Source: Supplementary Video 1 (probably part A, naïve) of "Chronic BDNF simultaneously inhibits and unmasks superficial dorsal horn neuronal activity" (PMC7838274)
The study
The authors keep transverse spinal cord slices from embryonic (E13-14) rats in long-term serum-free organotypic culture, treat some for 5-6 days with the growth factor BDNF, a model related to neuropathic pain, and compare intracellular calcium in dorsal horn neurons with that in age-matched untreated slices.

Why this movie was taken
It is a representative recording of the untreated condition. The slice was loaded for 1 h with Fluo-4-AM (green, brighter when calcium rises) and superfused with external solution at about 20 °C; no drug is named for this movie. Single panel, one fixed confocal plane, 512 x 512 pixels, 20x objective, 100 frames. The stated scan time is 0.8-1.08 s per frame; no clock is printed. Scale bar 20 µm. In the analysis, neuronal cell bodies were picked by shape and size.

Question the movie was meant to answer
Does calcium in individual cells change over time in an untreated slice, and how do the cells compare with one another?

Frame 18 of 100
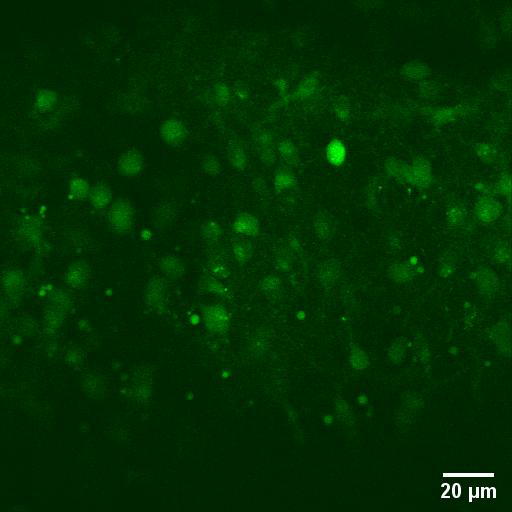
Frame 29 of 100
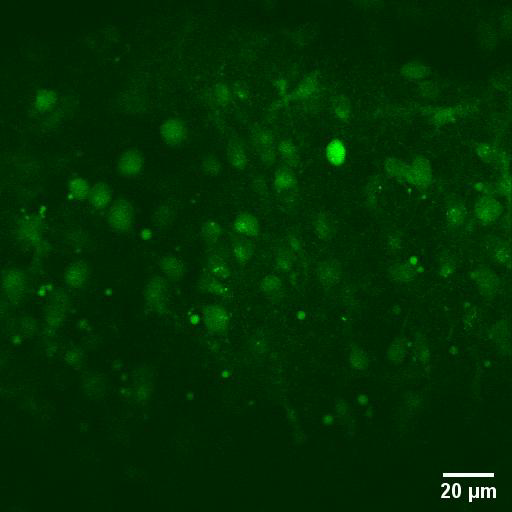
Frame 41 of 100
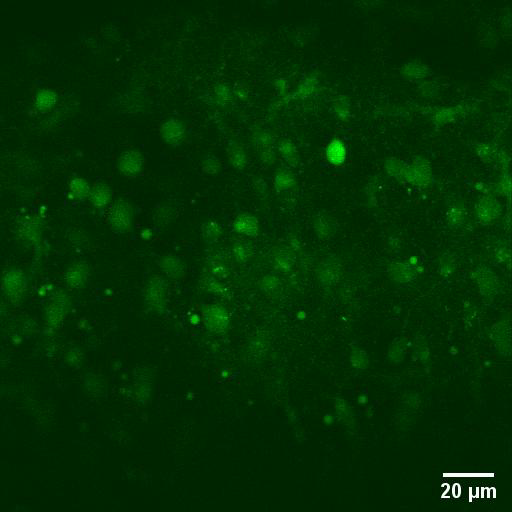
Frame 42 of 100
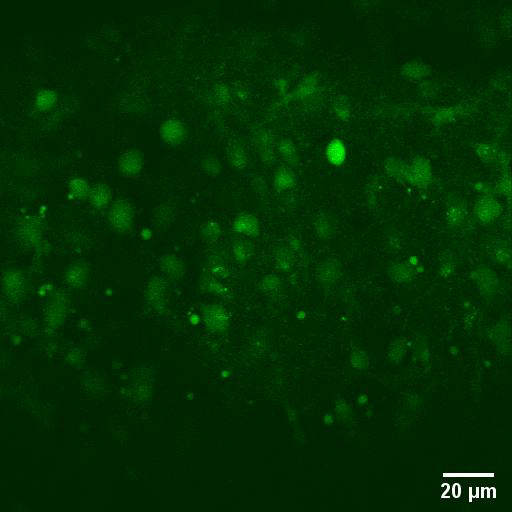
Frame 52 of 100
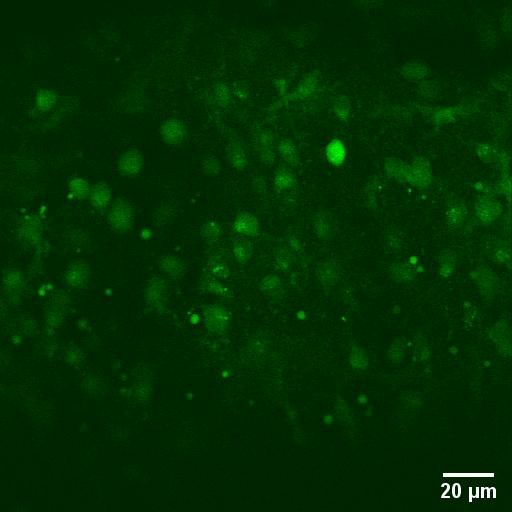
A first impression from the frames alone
Two groups of cells may take turns: burst-followers fall silent while the sustained group is active. Seen: during most of the second sustained phase the round soma and larger fused cell sit at their lowest levels without bursts. They return strongly at frames 41-42 as the edge cell recovers, and the round soma then answers most bursts, reaching its maximum at frame 94. Inference: the circuit may move between two activity states through lateral inhibition, or the burst-followers may simply have been fatigued. Alternation between ensembles would matter in a pain relay because it would imply competing output channels. Only one clear alternation is available.

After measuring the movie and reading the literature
Spinal slice bursts pause during sustained calcium activity
In one untreated rat spinal cord slice, 11 of 18 often-bursting cells showed no burst during either of two spells of about ten seconds or less when a few other cells stayed switched on, but those other cells also join the ordinary bursts, so two rival groups taking turns is not shown.

First, what is missing. Alternation needs many plateaus in long naive recordings, and blockers of fast inhibition. Neither is available: there are two plateaus in one slice, and the other movie has none in 80 somata. The first plateau taken alone does not show a significant loss of bursts (p = 0.071).

The silence of the round soma is seen. The edge cell has two long calcium elevations, frames 19-25 and 32-40. The round soma has no rise in either, fires at 27 between them, and resumes at 42. Of 18 often-bursting followers, 11 have no peak in either plateau and 7 keep at least one. Pooled, there are 8 rises where about 32 are expected; the second plateau carries the result (4 against 18, p = 0.01). Drift is sub-pixel and no frame repeats.

The "two groups" reading fails on counts. The fused soma is quiet only in the second plateau. Only 5 of 18 followers are significantly anticorrelated with the edge cell, and 7 of 18 are positively correlated. Eight of nine plateau cells rise with the round soma's ordinary bursts outside the window; one does not. For the edge cell this survives subtraction of its surroundings, 3.6 grey levels against 0.6 by chance. Clustering gives one main group. The "lowest levels" are close to the floor reached after other long gaps, so active suppression is not shown. Lower cells leading upper cells by one frame is scan order.

What remains is one shared burst network whose larger bursts lapse, firmly once and possibly twice, while a few cells hold a plateau. Coupling and chance are about equally likely. Against coupling: the presumed BDNF movie pauses for about 16 frames with no cell elevated, and the burst-interval test gives p = 0.009, 0.037 or 0.27 depending on how bursts are defined. Inhibition, refractoriness and tonic drive are untested.

The source paper calls naive cells mostly asynchronous and draws a plateau-like naive trace in Fig. 3B1, without discussing alternation or a pause. The nearest paper opened, PMC12206439, found that light-driven afferent depolarisation raised firing in many mouse dorsal horn neurons and nearly abolished population bursts. Only a possible spontaneous version in culture would be new. The decisive test is whether, over many plateaus, bursts are missing more often than in matched gaps.

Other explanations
1) Two ensembles competing through lateral inhibition (about 7%). For: round soma silent in P1 and P2; 5 of 18 followers negatively correlated with the edge cell. Against: 7 of 18 positive; 8 of 9 plateau cells join bursts; fused soma active in P1; no undershoot. Caveat: Fluo-4 at rest shows hyperpolarisation poorly (established knowledge), and blockers cannot be tested here.

2) Refractoriness or fatigue after a burst (inside the 45% coupled share). For: P1 starts with the burst at 18. Against: most other bursts are followed by another within 3-8 frames; P2 follows only a small event at 31-32.

3) Chance overlap of irregular gaps with two plateaus (about 45%). For: P1 p = 0.071, strict p = 0.27, plateau-free BDNF pause, post hoc choice. Against: pooled circular shift 0.01, P2 0.01, interval tests 0.005-0.037.

4) Artefact (about 3%): drift, focus, bleaching, scaling. Against: sub-pixel drift, independent changes between cells. Raster scanning does explain lower cells rising a frame before upper cells at 26/27 and 41/42.

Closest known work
PMC12206439 (opened, passages) is nearest: in neonatal mouse cord slices, light depolarisation of primary afferents raised ongoing firing in 409/773 dorsal horn neurons, depressed 41/773, and population bursts virtually disappeared. Same: sustained activity accompanies loss of population bursts. Left as new: a possible spontaneous instance in culture, with plateaus in a minority of cells - not established here.

PMC9539274 (opened, passages): spontaneous population bursts of dorsal horn neurons, 0.19 Hz, reduced by picrotoxin. Same: population bursts at a similar rate. Differs: electrodes, adult mice; no plateau cells in the passages read.

PMC7198714 (opened, passages): spontaneous synchronous bursts in embryonic rodent spinal cultures, without left-right alternation. Same preparation type; no plateau cells in the passages read.

PMC7838274 (source, opened): plateau-like naive trace in Fig. 3B1; no alternation reported.

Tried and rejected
Two-group split by correlation clustering: one large cluster and two single cells. Strongly negative pairs: almost none. Undershoot of the round soma: same floor elsewhere. Neuropil contamination as the reason plateau cells join bursts: rejected by ring subtraction in the four plateau cells tested. Lag of upper after lower cells: scan order. One decay fit (12-17) gave an implausible floor, not used. My first follower count (9 against 34.6) still contained some plateau cells; replaced by the stricter count in a check. My first claim of a lapse in both plateaus is narrowed because P1 alone is not significant.

